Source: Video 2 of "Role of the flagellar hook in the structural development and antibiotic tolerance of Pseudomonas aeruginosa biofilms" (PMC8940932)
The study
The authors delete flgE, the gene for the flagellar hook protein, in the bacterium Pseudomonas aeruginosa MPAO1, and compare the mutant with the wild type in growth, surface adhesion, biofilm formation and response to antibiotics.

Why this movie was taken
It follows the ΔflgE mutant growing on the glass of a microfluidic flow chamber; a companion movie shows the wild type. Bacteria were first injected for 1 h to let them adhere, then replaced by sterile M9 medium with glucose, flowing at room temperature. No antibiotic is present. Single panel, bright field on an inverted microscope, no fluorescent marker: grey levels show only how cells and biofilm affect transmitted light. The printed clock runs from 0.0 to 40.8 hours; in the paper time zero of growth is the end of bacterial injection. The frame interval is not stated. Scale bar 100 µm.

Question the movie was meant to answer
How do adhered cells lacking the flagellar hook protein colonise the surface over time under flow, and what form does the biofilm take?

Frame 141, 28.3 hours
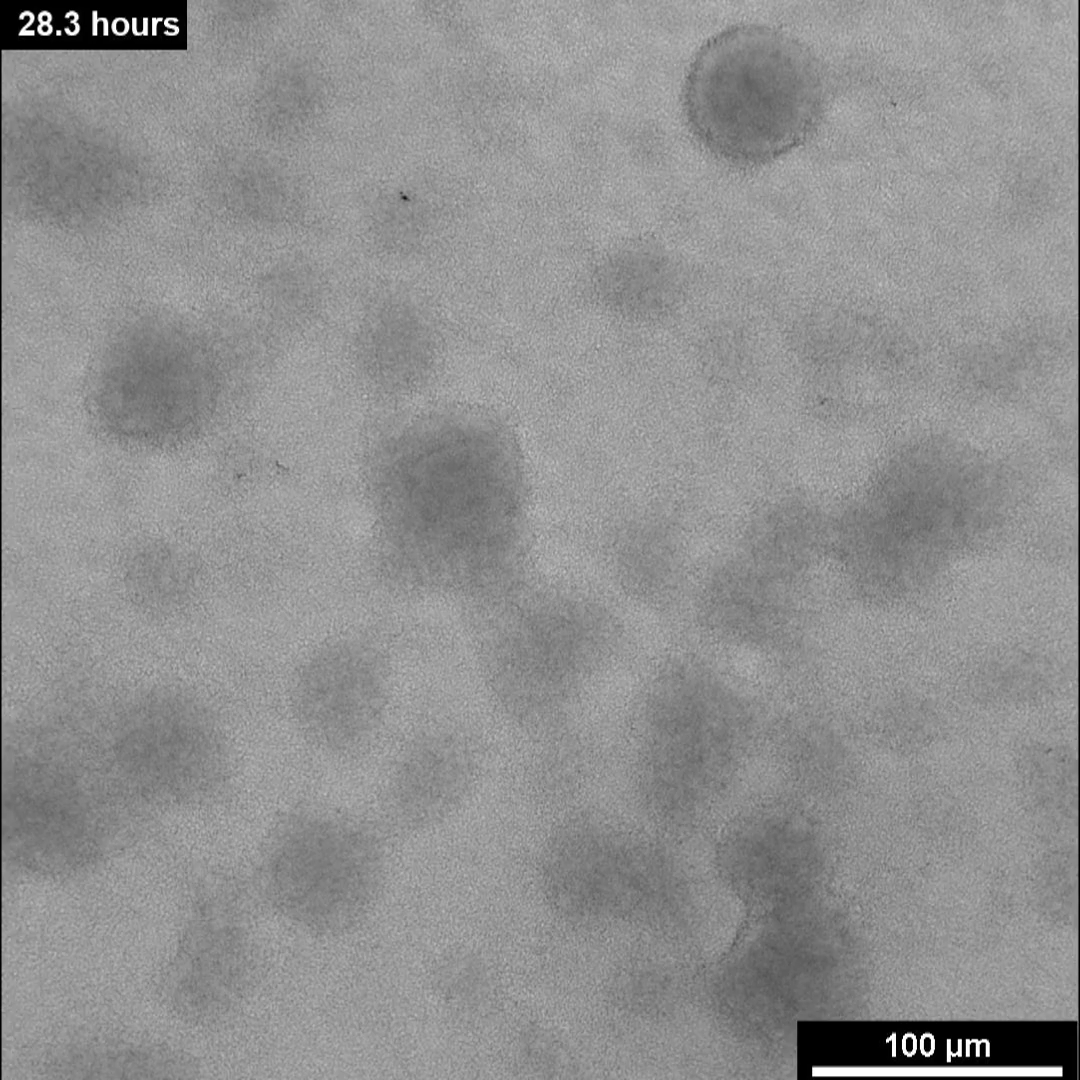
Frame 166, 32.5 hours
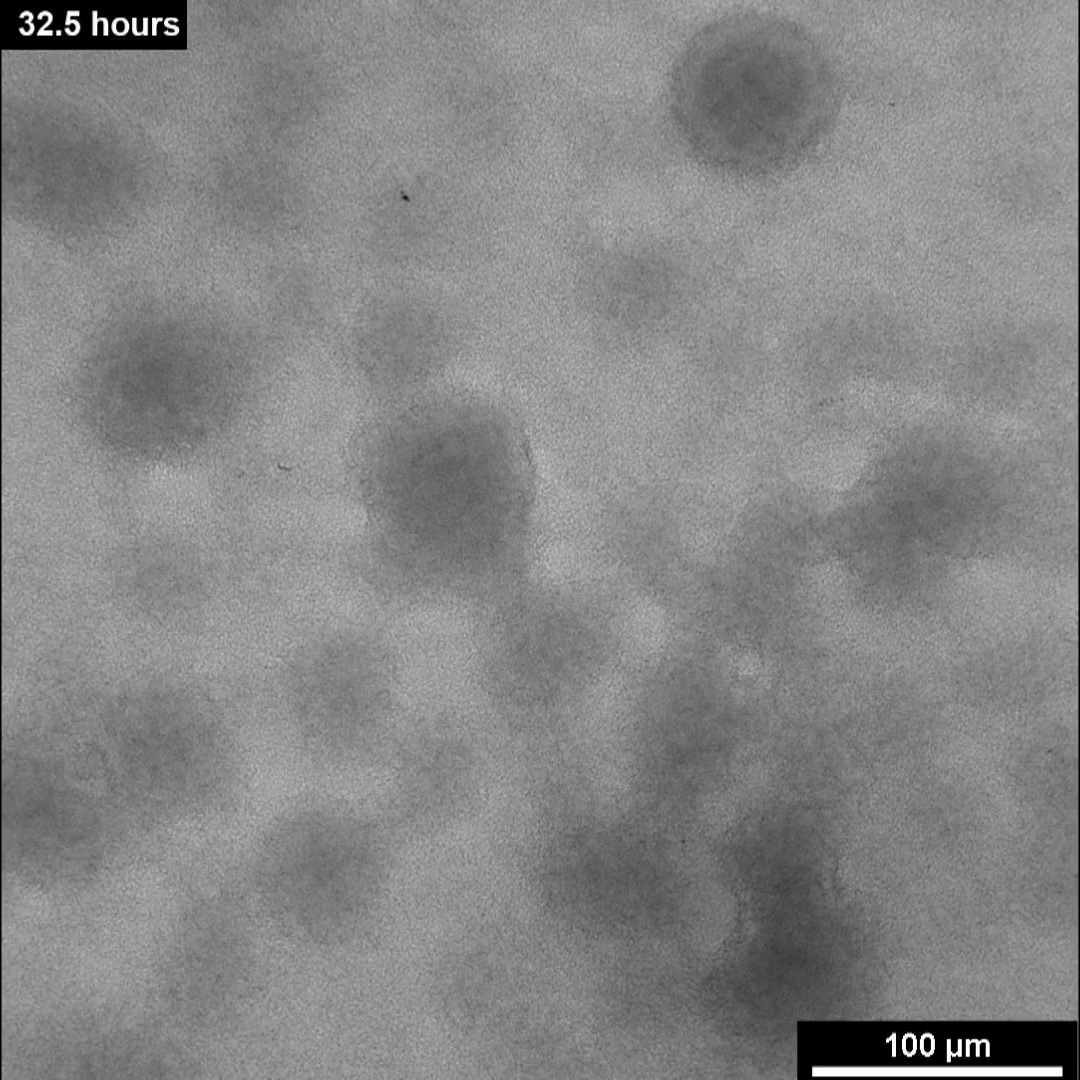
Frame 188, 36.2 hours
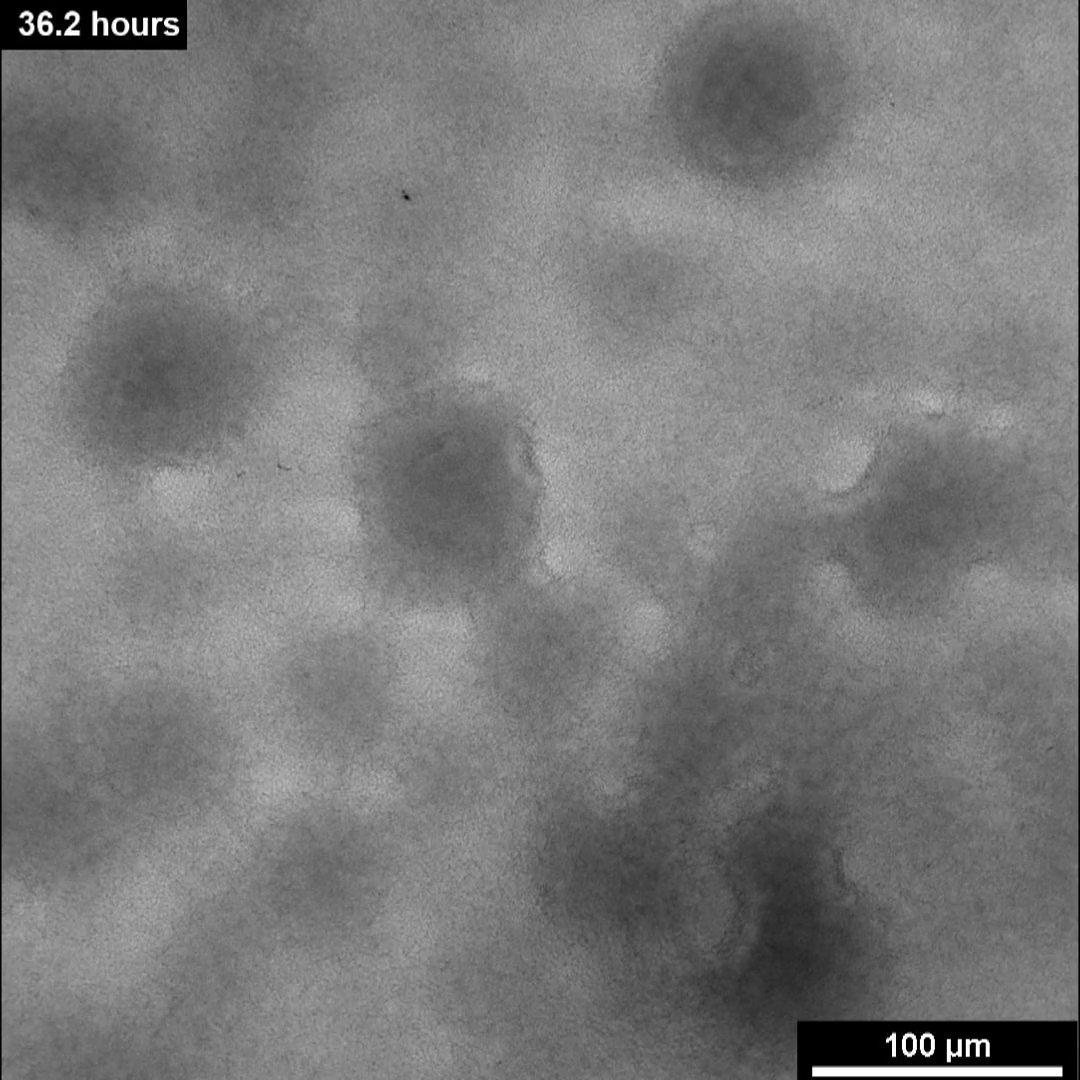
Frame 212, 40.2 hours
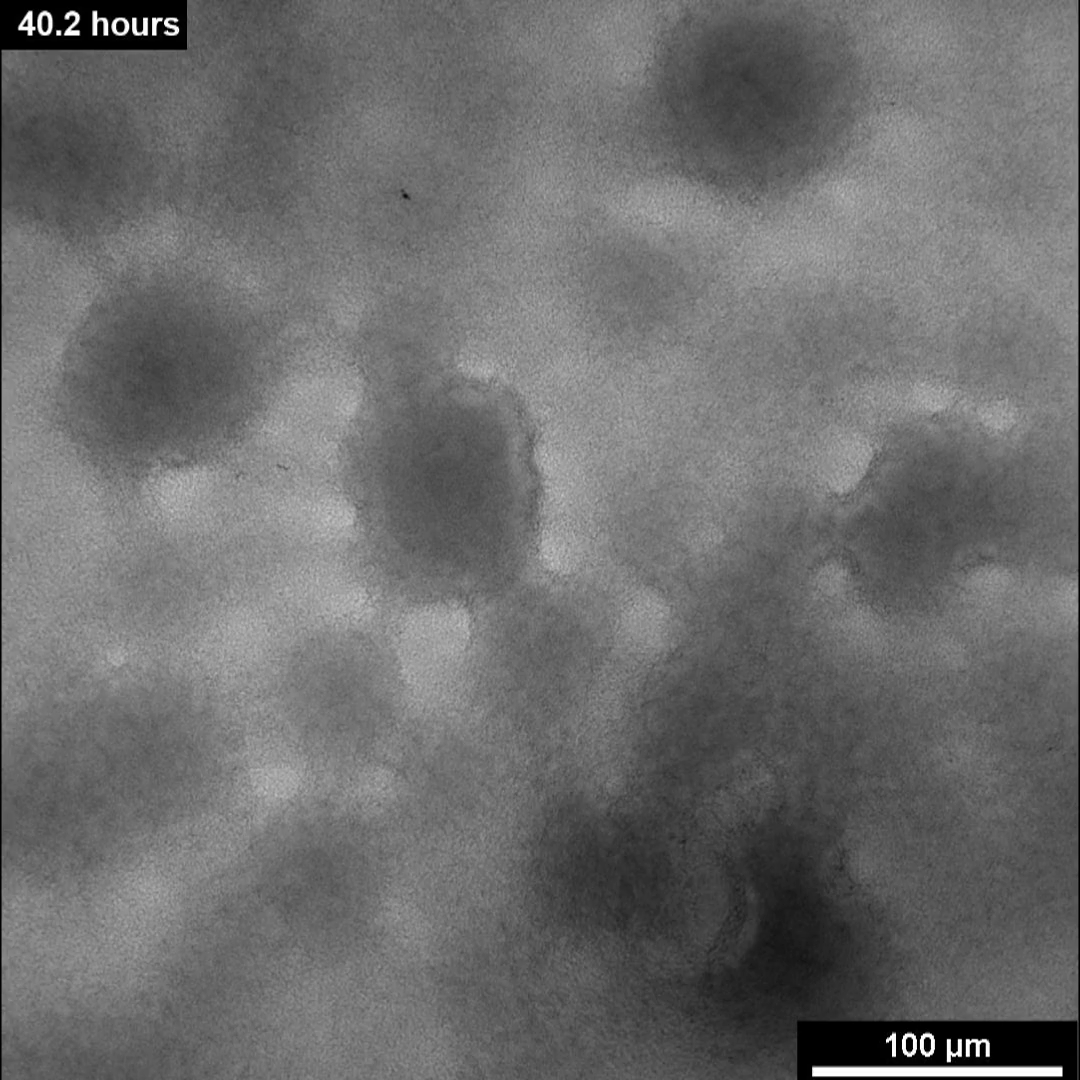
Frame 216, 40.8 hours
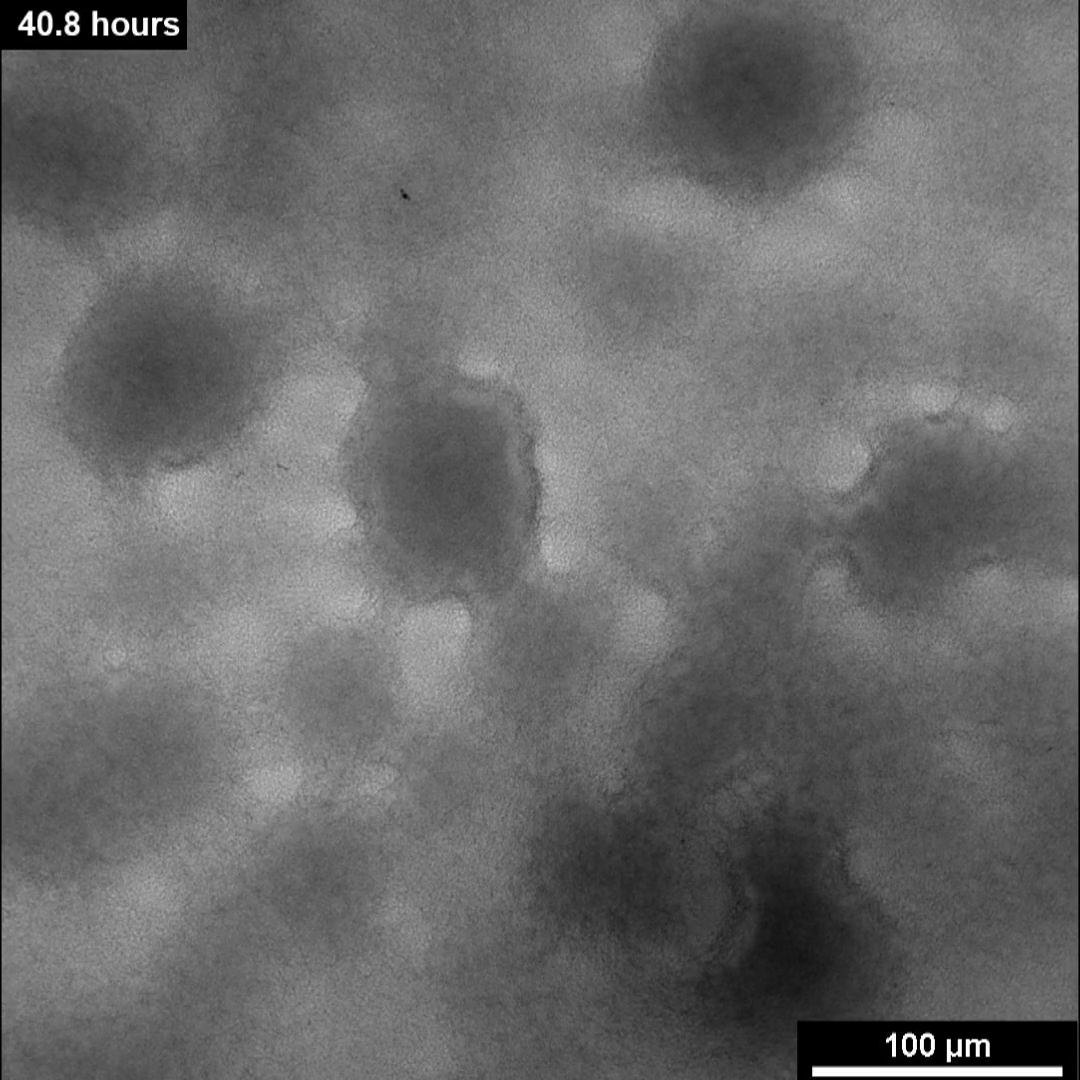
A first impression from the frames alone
Thin pale gaps sit against the largest mounds, with borders that sharpen over time. Seen: the brightest, sharpest pale patches abut big mounds rather than lying at random. They emerge after about 30 h, keep their place for hours and gain smooth scalloped borders. They lie on different sides of different mounds, which does not fit one lighting direction or a single downstream wake. Inference: local depletion of nutrients, inhibitory products, scour where flow speeds around a mound, or cells leaving the mound base. Refraction by a steep mound edge could brighten these places.

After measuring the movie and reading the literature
Pale pockets persist beside growing bacterial mounds
In one film of a hookless Pseudomonas biofilm, 18 of 18 measured pale pockets beside and between mounds darkened less than their surroundings, probably because biofilm stays thinner there, though thickness was never measured and only 3 of 18 became brighter.

First, what could not be tested: no focus series, thickness map or flow measurement exists for this movie, so what the pale gaps are, and why they form, remains inference.

A Pseudomonas aeruginosa mutant without the flagellar hook grows under flow into mounds on a thinner carpet. The first reader saw pale gaps against the largest mounds and suggested depletion, scour or cells leaving.

The gaps are real as image features. A fixed-threshold detector finds none up to frame 121, 2 at 150, 20 at 180 and 32 at 216. Drift is under one pixel from frame 154, and close-ups show crisp concave borders late on.

The surroundings change most. In 18 of 18 patches brightness falls less than in the ring, though patches were selected for final contrast. Twelve stay within about 11 levels, six lose 19-32, and only three brighten. This counts against cells generally leaving.

Parts of the description need trimming. Nearness to mounds is modest: p=0.01 against mounds at frame 150, 0.066 at frame 216. Small mounds have patches too, while the large top mound shows only an offset rise. The fused pair's crescent darkens to about 65. Different mounds do have gaps on different sides.

Thinner biofilm is my preferred reading (about 65%). Static texture is lower than in the ring in seven of seven patches tested; but it rises inside all seven over time, so they are not empty. One confocal image in the paper shows a cell-poor moat beside a mutant mound, after gentamicin and in another sample. Refraction at steep edges is the strongest rival (about 25%).

Signs of sparse early settlement are mixed: texture was below the ring in 11 to 15 of 18 patches at five early frames, with no early brightness difference. Depletion and shear were not tested.

None of three other movies repeats it cleanly. The wild type has no patches but no large mounds, so it cannot show that the gene matters. The gentamicin mutant movie is diffuse, then cracks.

The source paper is the nearest result: Fig 4C shows the same kind of pale lobes at 40 h, with arrows only on mounds, and passages read and supplement text do not discuss them. Figures S5 and S7 were not seen as images. Other papers opened describe cavities inside mounds (PMC2654510) or shear-limited pillars (PMC11735801). Voids between mounds are long known; only this movie's time course and counts are added.

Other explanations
1. Refraction or defocus at steep mound edges (about 25% as main cause; likely contributes to fringes). For: bright-field image, dark rim lines, scalloped borders, 3 of 18 patches rising. Against: discrete lobes on different sides of different mounds, some between small mounds, 15 of 18 not rising. Needed test, a focus series, cannot be run.
2. Cells leaving or scoured out (about 5-10%). For: 3 of 18 brighten. Against: 15 of 18 do not, and texture rises in 7 of 7. Flow limiting new deposition stays possible.
3. Display artefact or pure contrast illusion (below 5% for the main patches): drift below 1 px in the late period and no saturation in frames checked; frame-to-frame repeats were checked only over frames 84-91. It does explain the fused-pair crescent.
4. Patchy settlement as cause of thin pockets: weak and mixed. Texture was below ring in 13, 13, 11, 12 and 15 of 18 at frames 40, 58, 71, 84 and 93, but early brightness differences were near zero. Depletion and shear were not tested; varied sides argue against a single downstream wake only.

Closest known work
PMC8940932 (source; opened by passages and figures) is the nearest: the same kind of gaps can be seen in Fig 4C and a moat in Fig 6, without comment in the passages read. Left as new: only the time course of the pockets and their counts in one movie.
PMC2654510 (opened by passages): PAO1 mounds form matrix-free cavities, inside mounds rather than beside them.
PMC2705801 (opened by passages): microcolonies proliferate while other biofilm cells do not; no gaps in the passage read.
PMC11735801 (opened by passages): Bacillus subtilis pillars in flow, shear-limited height; different species, no persistent pockets in the passages read.
PMC7314104 (opened by passages): flagellar mutants aggregate and overproduce Pel/Psl; no gaps in the passages read.
PMC13059767 (search abstract only): flow and consumption shape nutrient gradients.
Channels and voids between P. aeruginosa mounds are established knowledge.

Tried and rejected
Difference-of-Gaussians detection alone: creates false halos beside dark mounds, so a top-hat test, raw radial profiles and absolute time courses were added. The a check detector and the 18-patch set still rest on that filter. Proximity: p=0.01 early, 0.066 late. Active clearance as the general case: 3 of 18 brighten. Single flow wake: not supported by angular profiles. Gentamicin movies as replicates: hits include shading, debris and cracks. Mound outlines were ragged for small mounds and parts of the left and right mounds, so profiles are approximate.

